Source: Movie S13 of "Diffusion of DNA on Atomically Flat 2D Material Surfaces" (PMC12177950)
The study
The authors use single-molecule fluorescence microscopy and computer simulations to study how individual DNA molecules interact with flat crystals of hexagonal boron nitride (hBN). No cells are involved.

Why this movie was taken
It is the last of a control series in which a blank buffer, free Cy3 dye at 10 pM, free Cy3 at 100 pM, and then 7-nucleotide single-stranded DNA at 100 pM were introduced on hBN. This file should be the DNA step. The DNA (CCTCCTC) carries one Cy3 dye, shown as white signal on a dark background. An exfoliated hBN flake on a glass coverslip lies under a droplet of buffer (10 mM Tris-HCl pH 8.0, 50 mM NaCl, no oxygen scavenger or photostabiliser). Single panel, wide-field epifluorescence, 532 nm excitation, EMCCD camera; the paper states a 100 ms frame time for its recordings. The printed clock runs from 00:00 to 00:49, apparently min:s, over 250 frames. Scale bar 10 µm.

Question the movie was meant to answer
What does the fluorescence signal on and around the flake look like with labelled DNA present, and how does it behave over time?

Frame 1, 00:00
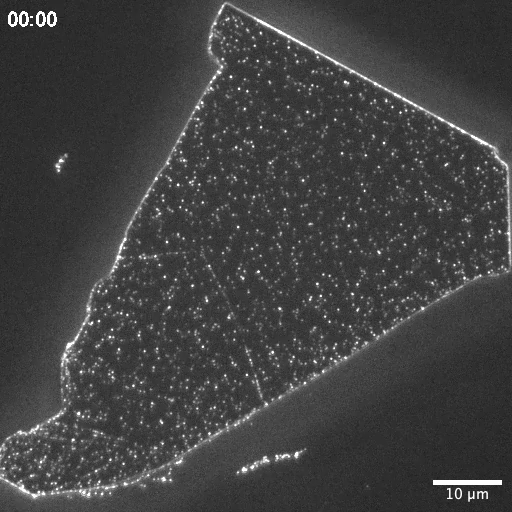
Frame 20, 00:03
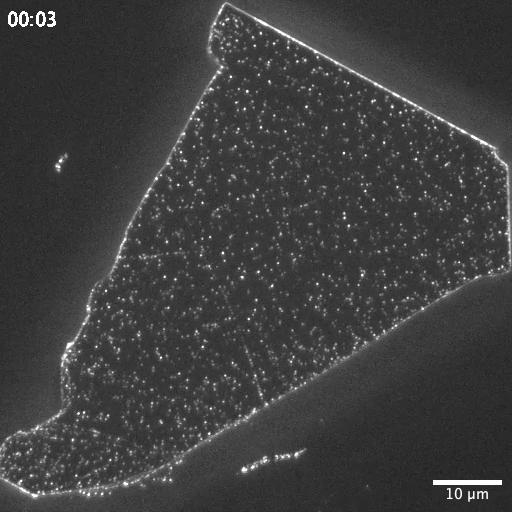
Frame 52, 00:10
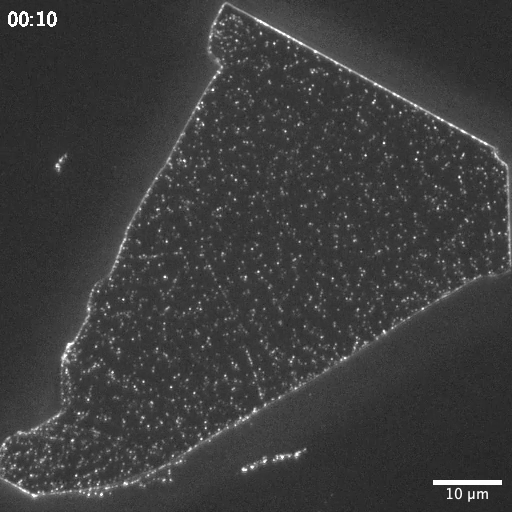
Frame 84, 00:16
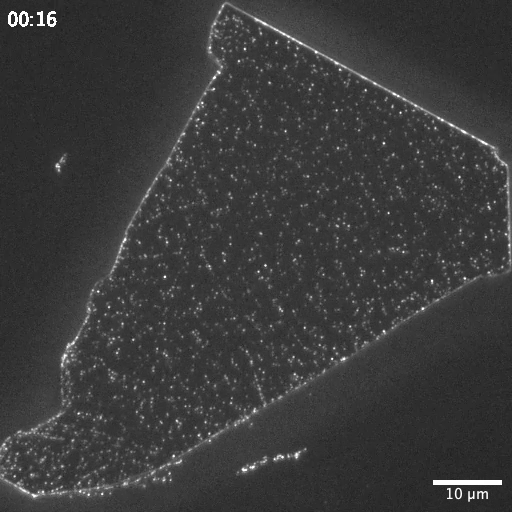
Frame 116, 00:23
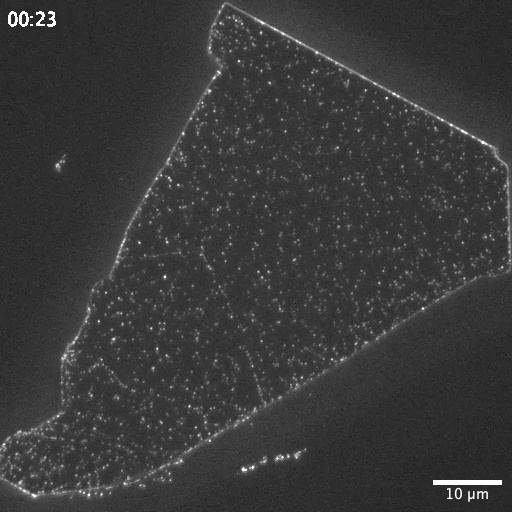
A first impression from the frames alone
Two internal lines seem to form one bent feature that is repeatedly refilled with strands, with the corner filled late. Seen: both lines keep their paths for 49 s while their lit segments change. The row has a dotted or streaky stretch around frames 114-136, and a bright emitter occupies the corner around frames 242-244 while the row is almost continuous toward it. By eye the two arms meet at very roughly 110-120 degrees. Inference: one atomic step or crack may bend at a crystallographic angle, holding strands and perhaps passing them along it, with the corner as a stopping point. Occupancy by separate landings or blinking is not excluded.

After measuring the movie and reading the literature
DNA spots mark a bent line on crystal
Short DNA strands crowd on two thin lines that meet at a bend on one flat boron nitride crystal, but movement along the lines, refilling and late filling of the corner are not shown.

The test that transport needs came out against it. Displacements on the lines look three to six times larger along than across. But lines of immobile, blinking spots, simulated and run through the same tracking, gave a ratio of about 7 (median of 12 runs, range 0.7-25) and a similar share of 'moving' tracks. Link swaps between neighbours on a crowded line suffice. Movement along the line is therefore not shown.

What is shown: on this one flake, short Cy3-labelled DNA crowds on two fixed lines, a row from the left rim and an oblique line, whose axes meet. Drift is at most 0.2 pixel; none of 150 random lines scores as high as either arm; density is three to four times that of the terrace throughout. The axes intersect at the corner at 111-112 degrees. A single bent feature fits, but short gaps remain.

The reader's angle was right; its crystallographic reading is weak. Four of four flake edges agree on a lattice, and the arms lie four to five degrees off its axes; a neighbouring line is about fifteen degrees off. A zigzag step, a tear or a wrinkle could all do this.

'Corner filled late' is wrong. The corner is bright at the start and dimmest at the end; the late spot lies about 0.3 um along the row, having been nearest the corner at frames 215-224. 'Repeatedly refilled' is unproven: 16 of 25 sites relight, but new tracks per occupied site are no commoner than on the terrace, and blinking looks the same. One emitter may slide from above the corner onto the row, with a brightness dip that allows a swap; no track joined the row and the oblique. A barrier could not be shown.

On the same flake, the two lines are absent in three of three movies without DNA, while the rim is detected; the lower oblique line is already detectable with free dye, so that one is a feature of the crystal. Movie S3, another flake, has a faint kinked line; S1 shows none by eye.

The paper covers the wider idea: boundaries at step edges, linear motion along a line, simulated motion along a step, bent steps by AFM, and bending at a ribbon junction. Figure S7d shows these very lines without comment. What is left is one unreported off-lattice example. AFM of the corner and sparse DNA would test it.

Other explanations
1) Bend at a crystallographic 120 deg: about 15%. Four of four flake edges lie at 28-30 deg modulo 30 (28.4, -32.0, -60.3, 88.2), but the row is about 4 deg and the oblique about 5 deg off a lattice axis, the bend is 111.5 deg, and the separate lower line (73 deg) is about 15 deg off, the maximum possible. A finely zigzag step could average to this.
2) Strands creeping along the line: about 30%. By eye one terrace emitter (id 18060, frames about 167-197) shuttles along the row on one side; otherwise the statistics do not exceed the immobile simulation. The simulation used guessed blinking rates and brightness, so it removes the evidence rather than disproving motion.
3) Passage round the corner: about 20%, from 1 candidate event. id 23641 goes from (200.7,246) at frame 208 to (197,250.6) at frame 244, from above the corner onto the row. Brightness dips at frames 212-214, so a swap is possible. 0 tracks linked the row and the oblique.
4) Wrinkle, crack or buried line instead of a step: about 35%; off-lattice angles favour it somewhat.
5) Drift or compression making the lines: <3%.

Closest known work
Nearest: PMC12177950 (source, opened): same system; step confinement, linear motion along a line, bending at a ribbon junction, AFM of bent steps. Left as new: one natural bent line, decorated with DNA, at an off-lattice angle, seen on one flake. PMC10533396 (opened, passages): emitter trajectories on pristine hBN from activation of neighbouring defects, no DNA. PMC13195644 (opened, passages): dye-DNA blinking and bleaching on hBN, supports the blinking explanation; no line transport in the passages read. PMC6787186 (search opening only): ssDNA stretching on graphene/hBN heterostructures. Five searches gave no paper on DNA rounding a natural hBN step corner.

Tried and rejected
Transport along the line (anisotropy and moving minority reproduced by immobile blinking spots in 12 simulations). Late corner filling (corner dimmest at the end). Extra refilling compared with terrace. Barrier by crossings (too few events). Row-to-oblique tracks (0 found). Third arm at the corner (not significant). Lines before DNA (row and upper oblique absent in 3 of 3; lower oblique present in 2 of 3). Limits: simple mutual-nearest linking, 4 px limit, no gap closing; ids near dense sites can swap (id 18060 after about frame 200).

